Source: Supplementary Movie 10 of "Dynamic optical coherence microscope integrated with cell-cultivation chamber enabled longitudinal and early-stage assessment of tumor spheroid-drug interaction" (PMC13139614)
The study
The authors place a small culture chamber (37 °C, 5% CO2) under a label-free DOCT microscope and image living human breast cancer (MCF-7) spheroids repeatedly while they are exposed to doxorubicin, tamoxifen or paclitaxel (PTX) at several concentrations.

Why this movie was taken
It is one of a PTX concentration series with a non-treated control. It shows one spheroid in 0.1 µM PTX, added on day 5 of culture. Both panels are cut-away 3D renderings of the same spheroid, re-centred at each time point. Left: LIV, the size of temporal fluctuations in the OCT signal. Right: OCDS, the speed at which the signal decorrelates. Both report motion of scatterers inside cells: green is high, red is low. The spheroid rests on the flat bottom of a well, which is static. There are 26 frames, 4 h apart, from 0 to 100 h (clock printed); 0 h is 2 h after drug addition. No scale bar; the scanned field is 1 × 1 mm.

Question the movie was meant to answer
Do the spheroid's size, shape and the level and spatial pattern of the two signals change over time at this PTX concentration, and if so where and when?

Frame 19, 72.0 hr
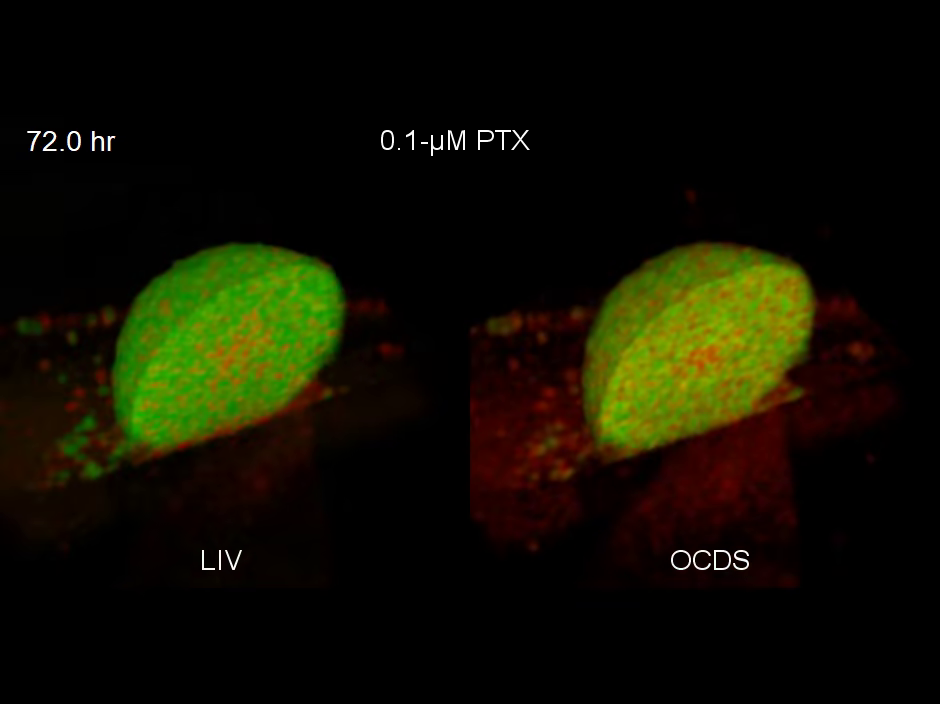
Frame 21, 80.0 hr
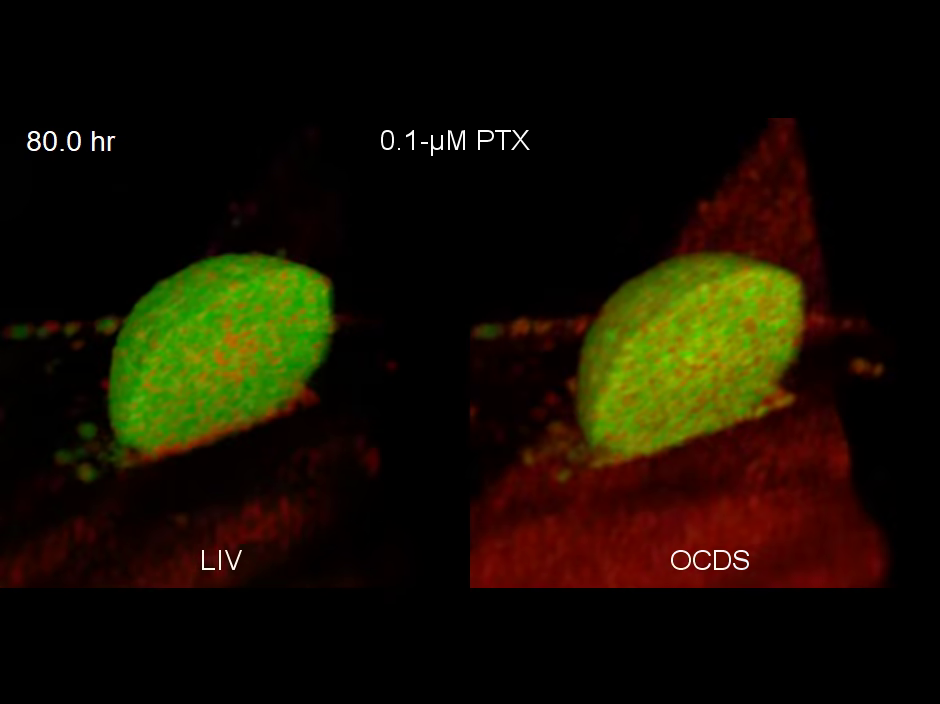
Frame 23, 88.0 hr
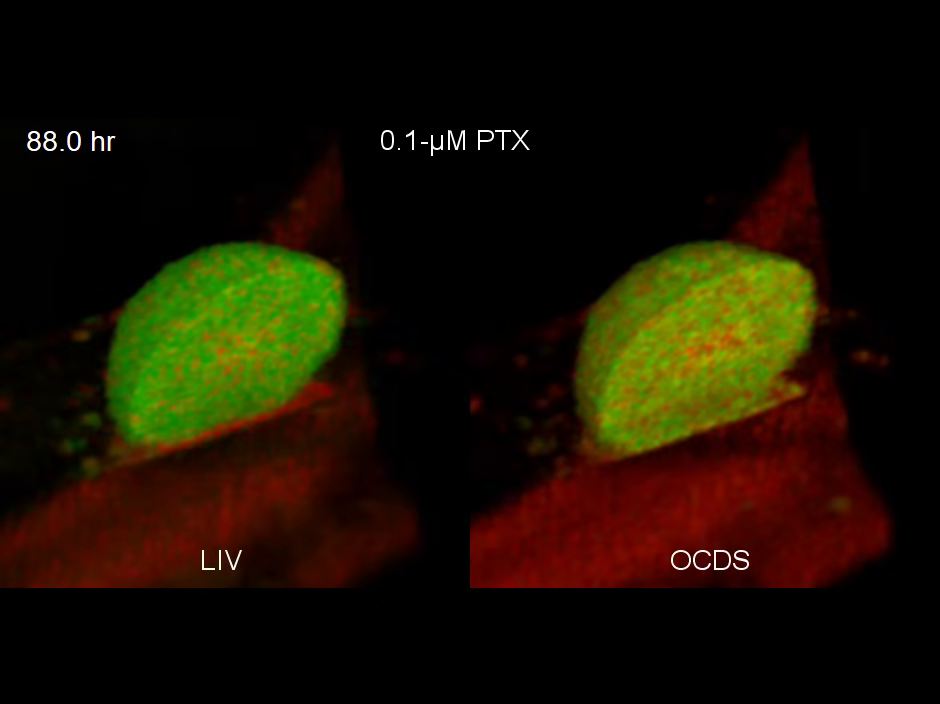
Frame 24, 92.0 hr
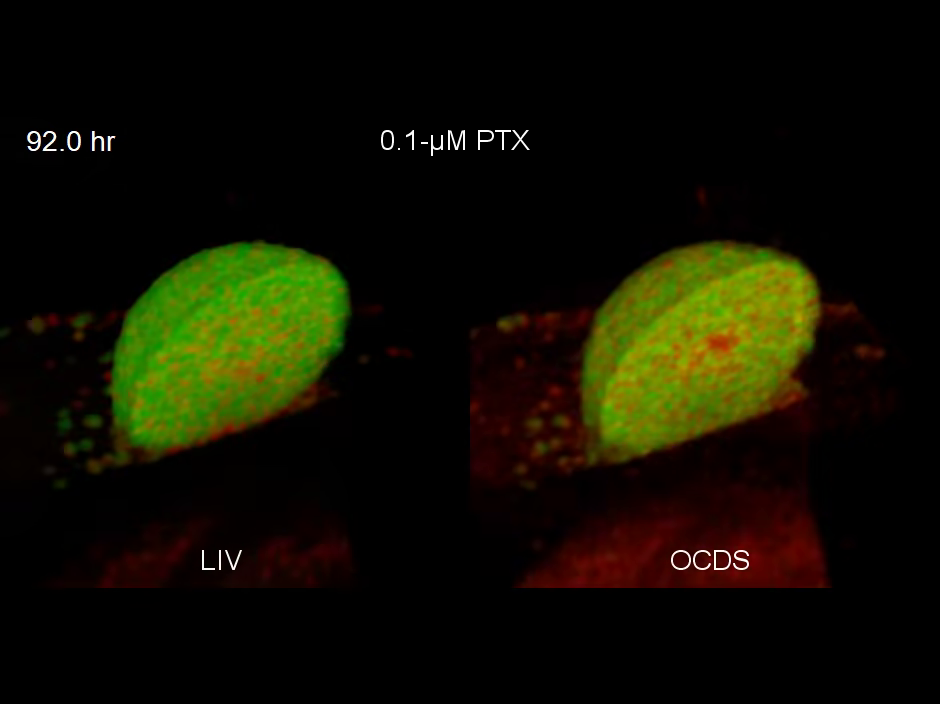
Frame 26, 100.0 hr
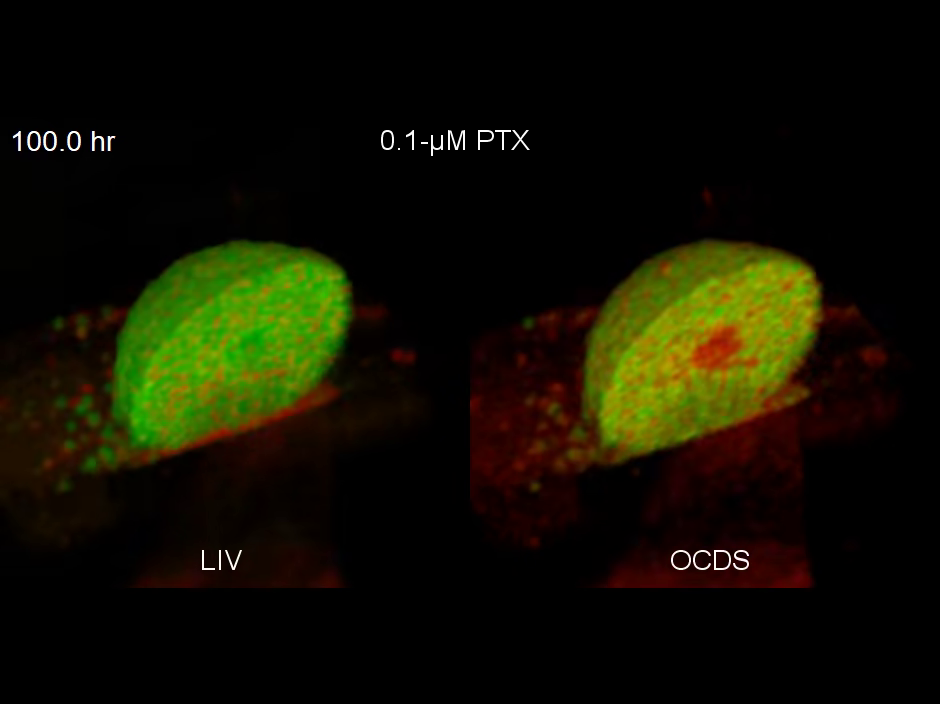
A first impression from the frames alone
The core swaps its dynamic state in about 8 h: fluctuation size rises above neighbours as OCDS collapses. Seen: the low-OCDS area is a loose patch at 84-88 h, compact at 92 h, several times larger at 96 h and slightly larger at 100 h. LIV no longer dips there at 92 h and forms a small high-LIV island by 96-100 h. At 0 h the centre was low in both signals, so the early and late cores are different states. Inference: core cells may be degenerating and releasing freely moving contents that decorrelate faster than OCDS can follow. Large but slow organelle or cell displacement is the alternative. The step is fast compared with the preceding day of drift, which suggests a threshold event. According to the notes, an untreated spheroid shows the same late combination, so it need not be a paclitaxel effect.

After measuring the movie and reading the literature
Spheroid core fluctuates strongly while OCDS falls
In the last 12 hours of a four-day recording, the centre of a tumour spheroid begins to fluctuate strongly while its apparent motion speed falls; the authors already report this, explain it as very fast motion in a dying core, and see it in an untreated spheroid too.

What is untested comes first: nobody stained these spheroids for dead or leaking cells, the cores were not sampled at a faster frame rate in print, and the movie contains rendered colours from one cut plane. Cause is inference.

What is seen is clear. At 80 h the centre fluctuates less than its surroundings and has ordinary OCDS. OCDS then falls in a compact patch (0.43, 0.32, 0.23, 0.20 at 88, 92, 96, 100 h, against about 0.5 around it), while LIV there rises from below its neighbours to above all 36 comparison disks at 96 and 100 h (0.74, 0.83). The signs survive moving the measuring disk by 6 pixels, though narrowly for LIV at 96 h. The patch grows to 1355 pixels while the outline is stable. At 0 h both signals were low together, so early and late cores differ, as the first reader said. The steepest part takes about 8 h; the whole change takes at least 12 h and is unfinished.

It is neither general nor due to paclitaxel. One of five other movies, the untreated spheroid of this series, shows the same combination. The other four (1 and 10 µM paclitaxel and two other controls) develop lower central OCDS with LIV that is level, unresolved or low.

The contradiction between the signals is best explained by measurement. OCDS is fitted between 204.8 and 1228.8 ms with frames 204.8 ms apart, so motion that scrambles the signal within one frame reads as slow. The authors' swiftness metric is high in this core at 100 h and in the untreated one, which argues against slow large movement. The core is not dim, which argues against noise. Their 2023 paper had shown by fast sampling that low-OCDS cores are fast, and suggested high LIV marks recent death. Leakage from necrotic cells is the authors' hypothesis, plausible but unproven. A threshold event is not supported: the edge is graded and the control's OCDS declines over about a day.

The paper reports the finding: arrows in Fig. 5, text, and a supplementary section with Fig. S9. Fig. 6 plots whole-spheroid means and does not isolate the core. Fig. 7's Study-2 control core is low in both signals. Only the timing between 80 and 100 h is undescribed. My earlier claim that OCDS leads LIV failed: both change at 92 h here, and OCDS leads only in the control. The observation is real, and it is already in the source paper.

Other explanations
Slow, large displacement (about 5%): predicts low OCDS, but conflicts with high swiftness at 100 h.
Cut plane moving through a constant core (about 3%): rendering is re-centred, the change is progressive over 88-100 h with a stable mask, a similar course occurs in the control, and the en face sections in Fig. S3 show a red OCDS core at 100 h and not at 80 h. The volume itself was not available.
Noise or attenuation in a dim core (about 2%): could raise LIV and flatten late correlation. Tested: rendered core brightness is 1.03 of the ring in the LIV panel and 1.08-1.13 in the OCDS panel at 96-100 h, so the core is not dim (brightness encodes OCT intensity with the render's shading).
Global colour rescaling: would not move the two panels in opposite directions at one spot.
Paclitaxel effect: not supported; 1 untreated spheroid shows it, and 1 and 10 µM do not.
Other change giving fast motion without necrosis (about 30%): cannot be separated without staining.

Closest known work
Nearest: PMC13139614 (source, opened): same spheroid, same core, both signals, same mechanism. Left as new: only the 4-h timing between its 80 h and 100 h figures.
PMC10505213 (opened): HT-29 core with high LIV and low OCDS versus MCF-7 core with both low; fast sampling shows fast dynamics in both; aliasing named as the reason OCDS reads low; the LIV difference put down to time since death onset. Differs: separate spheroids and cell lines, not one core changing.
PMC10858208 (passages): MCF-7 control cores low in both signals, matching dead-cell stain.
PMC8606131 (passages): OCDS delay range; fast dynamics not measurable with the 3D protocol; necrotic core low in both.
The swiftness/aLIV methods paper cited in the supplement was not found by search and not read.

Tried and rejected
OCDS falling before LIV rises, which my first draft kept as a remnant: withdrawn. Against each signal's own baseline both change at 92 h here; in the control OCDS leads (84 vs 92 h), so 1 of 2.
Threshold event: not supported. Paclitaxel cause: not supported.
Dim-core noise: tested and disfavoured.
Locating the core at each frame's OCDS minimum biases the dip, so a fixed position was used; that position was itself chosen from the late core.
Fixed-position registration failed in several TAM-control frames (offsets to -73 px); for that movie I rely on the image and frames 24 and 26. At 1 µM the late LIV difference is +0.05 with offsets from -0.04 to +0.11: unresolved from zero. At 10 µM it is -0.04 to -0.08.
Further searches found no closer paper.

